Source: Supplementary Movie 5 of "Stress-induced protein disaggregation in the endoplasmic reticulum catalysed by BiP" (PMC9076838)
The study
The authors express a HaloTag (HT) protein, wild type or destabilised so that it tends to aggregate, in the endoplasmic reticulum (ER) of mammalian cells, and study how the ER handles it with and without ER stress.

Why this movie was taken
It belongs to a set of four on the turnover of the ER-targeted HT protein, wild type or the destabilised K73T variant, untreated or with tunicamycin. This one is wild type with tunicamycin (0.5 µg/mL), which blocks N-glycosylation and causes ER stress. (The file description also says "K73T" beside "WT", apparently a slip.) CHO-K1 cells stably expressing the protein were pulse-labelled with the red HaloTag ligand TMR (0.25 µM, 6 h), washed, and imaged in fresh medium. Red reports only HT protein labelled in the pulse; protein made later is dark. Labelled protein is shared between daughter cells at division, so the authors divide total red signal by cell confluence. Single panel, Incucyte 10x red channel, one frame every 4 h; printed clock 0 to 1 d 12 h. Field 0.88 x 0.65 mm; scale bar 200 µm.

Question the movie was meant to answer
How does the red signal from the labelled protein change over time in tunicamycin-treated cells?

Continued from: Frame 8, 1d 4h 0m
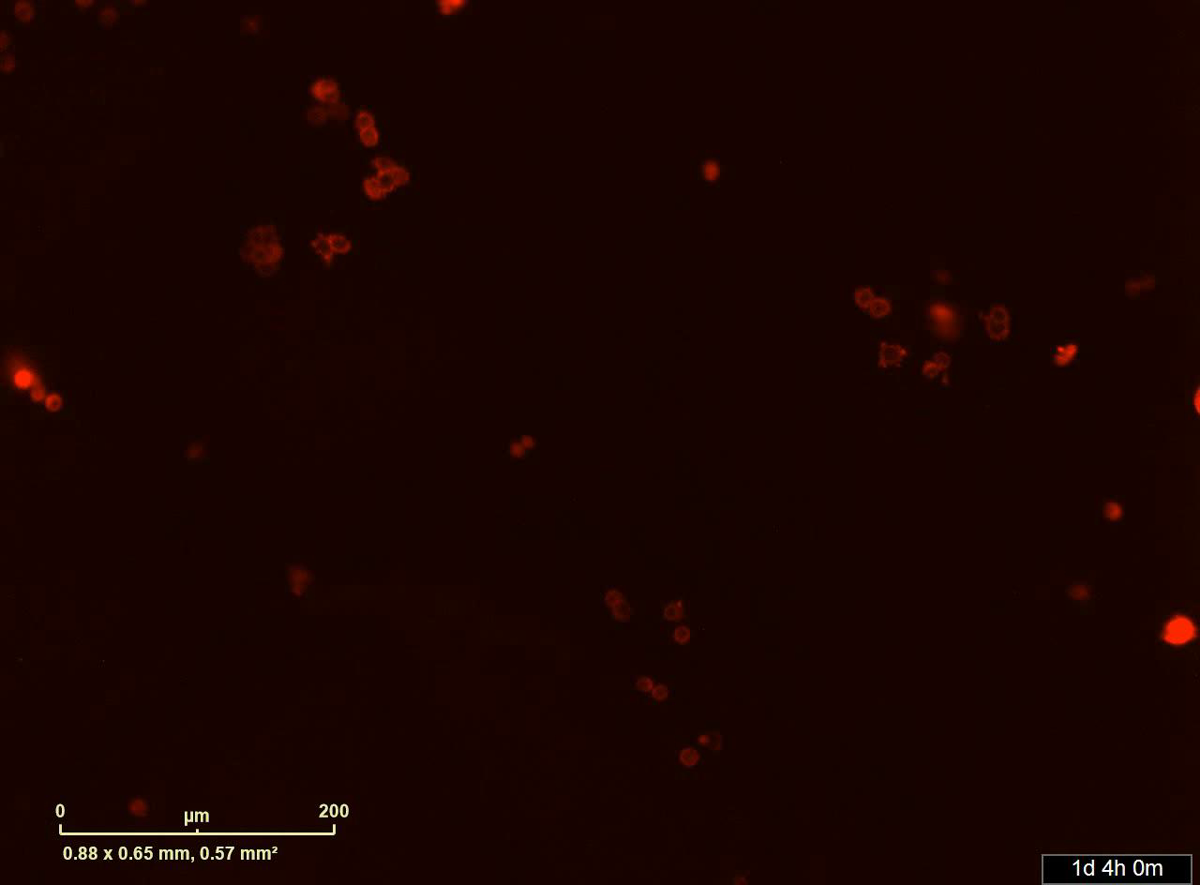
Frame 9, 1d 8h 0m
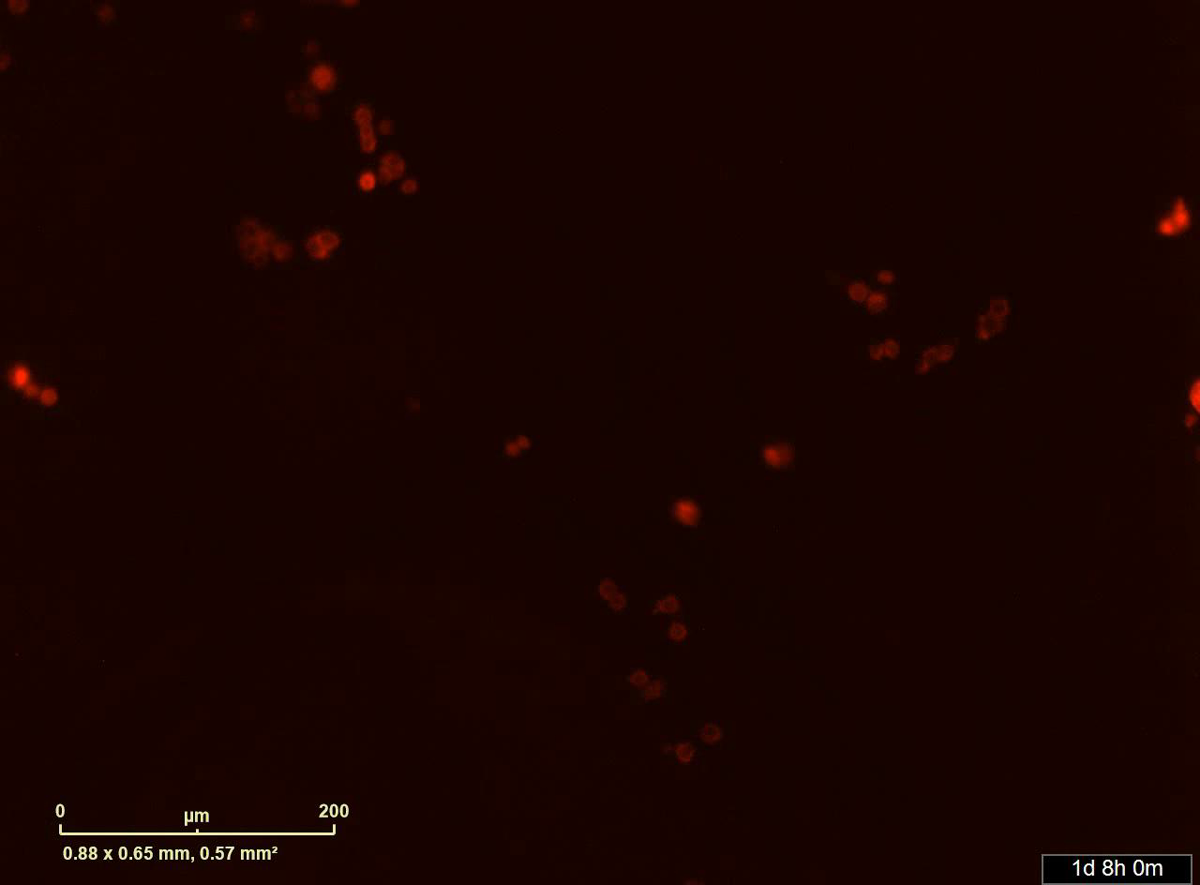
The loose cells turn over almost completely in this interval, while the attached CHO-K1 cells stay in place with their labelled HaloTag. Most of the compact or blurred cells scattered around the groups four hours ago are gone, including the very bright one near the lower right, and others sit in new places. This exchange fits cells floating or barely attached. It changes total signal without synthesis or degradation.

Attached cells still show TMR around dark centres. The right-hand group looks somewhat dimmer, but softer focus prevents reading that as faster turnover. Its angular cell is now two small rounded lobes, probably daughters, though fragmentation remains possible. In the large cluster, one cell has become bright and compact and a neighbouring pair has drawn together, perhaps loosening under stress; no clear mitosis is seen.

The faint cell in the lowest group now shows an intact ring, which argues against its having been dying. The left trio's bright cell persists.

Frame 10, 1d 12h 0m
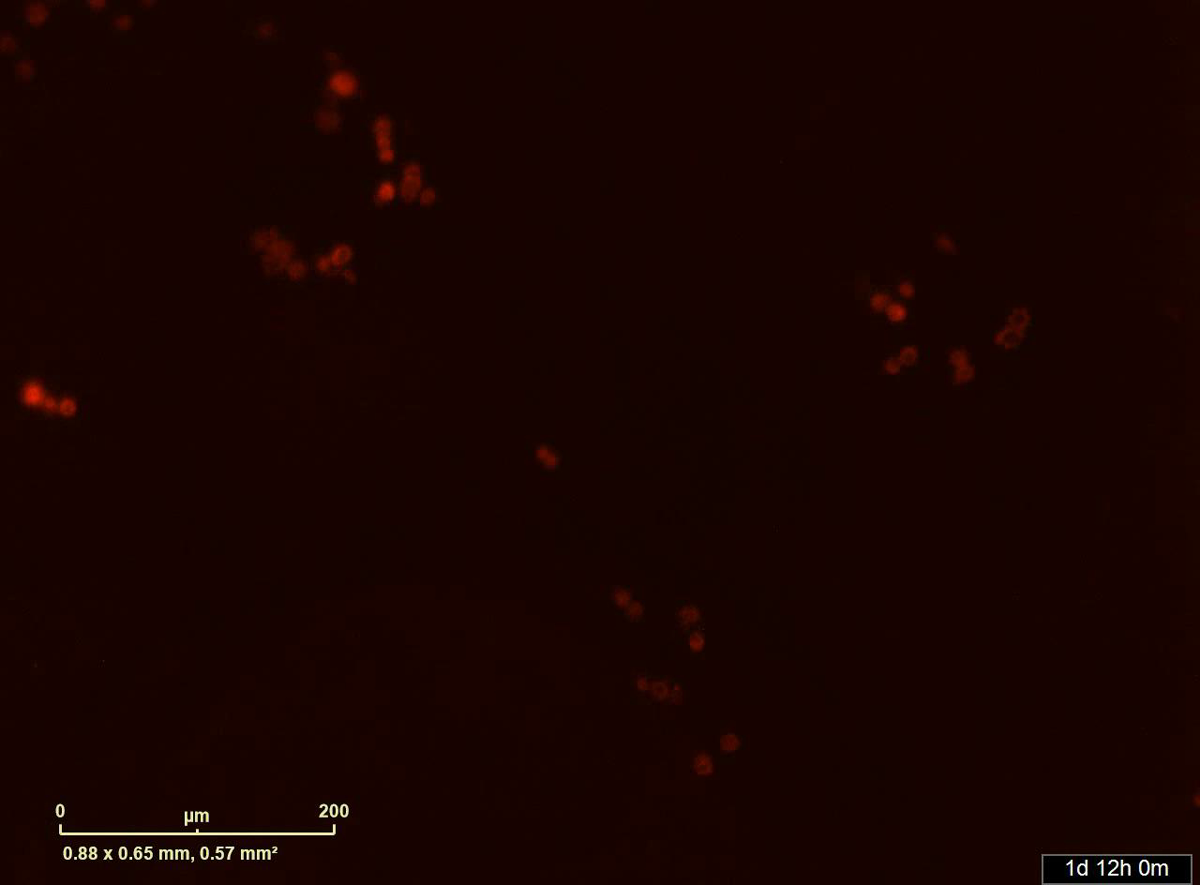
The attached CHO-K1 cells end the 36-hour chase still carrying the labelled HaloTag in their ER, and the main loss of signal is of loose cells. The very bright cells at the right edge and the two between the right-hand and lower groups have gone, probably floated off, so total red falls without degradation inside cells. A faint blurred cell has arrived above the right-hand group.

The attached groups shift together with the view and show no consistent dimming; several still have TMR around dark centres. The right-hand group's two small lobes have moved apart and one shows a clear ring, favouring daughters over fragmentation. Small bright spots flank a ring in the lower group; division, ER condensation and fragmentation are all possible. The left trio's bright cell remains unsplit.

Overall, slow turnover plus dilution by division fits best; tunicamycin triggers no obvious rapid clearance. Without an untreated comparison, this movie cannot show whether stress slows degradation.

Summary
CHO-K1 cells hold a cohort of TMR-labelled wild-type HaloTag in the ER. Degradation or secretion can remove it from a cell; division only shares it out. At 0 h TMR surrounds dark centres, probably nuclei, as expected for perinuclear ER.

In tunicamycin the cells keep dividing for a time. At least seven new pairs form by 8 h and about six more by 20 h; none is clear afterwards. In the right-hand and lower groups no lineage clearly divides twice, as if cells finish one cycle and stop. From 8 h spindle-shaped cells at the left edge become compact, concentrating their label.

Daughters are dimmer, but whole groups are not: TMR still rings dark centres and group totals do not fall. At 28 h the view shifts by about 60 µm and loose, already labelled cells arrive; by 36 h most are gone and the attached groups remain labelled. Slow turnover of folded ER protein plus dilution fits best; rapid clearance does not.

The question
The red signal does not measurably decline over 36 h. The left trio ends within about 5% of its starting total, while the large cluster and lower group end about 30% and 80% higher. Apparent dimming of cells is sharing between daughters. Total red in the field drifts up by about 20% by 24 h, jumps by half at 28 h with the loose cells, then returns near its earlier level. Signal per labelled area is about the same at 0 and 36 h.

A closed cohort cannot grow, so the rises probably reflect focus, cell rounding or residual ligand; incomplete first labelling or trapped dye is a known problem in HaloTag chases [PMC7255903]. They could hide a modest loss, so I cannot give a half-life, and labelled area is not the authors' confluence.

In the untreated wild-type movie labelled area grows 5.5-fold and total red about 4-fold by 32 h, so signal per labelled area falls by about a quarter. In tunicamycin, area barely changes by 24 h. Signal divided by area thus falls mainly where cells grow, and its steadiness here partly reflects growth arrest. K73T in tunicamycin, which also does not spread, loses about a quarter of signal per labelled area by 36 h, a hint that the folded protein is kept better. These are single fields in different wells.

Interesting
1. New pairs become rarer after about 8 h and none is clear after 20 h, while untreated cells fill their field. In other work, strong PERK activation, as by high-dose tunicamycin, arrests cells in G1 by blocking cyclin D translation [PMC11238080]. Confidence is moderate for the arrest, low for its cause. Frequent phase imaging with a FUCCI reporter, with and without a PERK inhibitor, would test it.

2. Treated cells stay small and compact, whereas many untreated cells are long and spread. Weak adhesion from underglycosylated receptors or ER-stress growth arrest could explain it. Spiky, spotted outlines at 24 to 28 h could be retraction, blebbing or ER condensation, and focus contributes. Imaging ER, membrane and surface integrins, and comparing thapsigargin, which stresses the ER without blocking glycosylation, would separate these.

3. The left trio's bright cell stays compact from about 12 to 36 h without visibly splitting, and a similar right-hand cell detaches by 24 h. Poor adhesion, mitotic arrest or death could explain them. The loose cells at 28 h come with a view shift that the K73T tunicamycin movie shares, so plate disturbance probably freed or moved them. Phospho-histone H3, annexin V and an undisturbed, vehicle-treated plate would help.

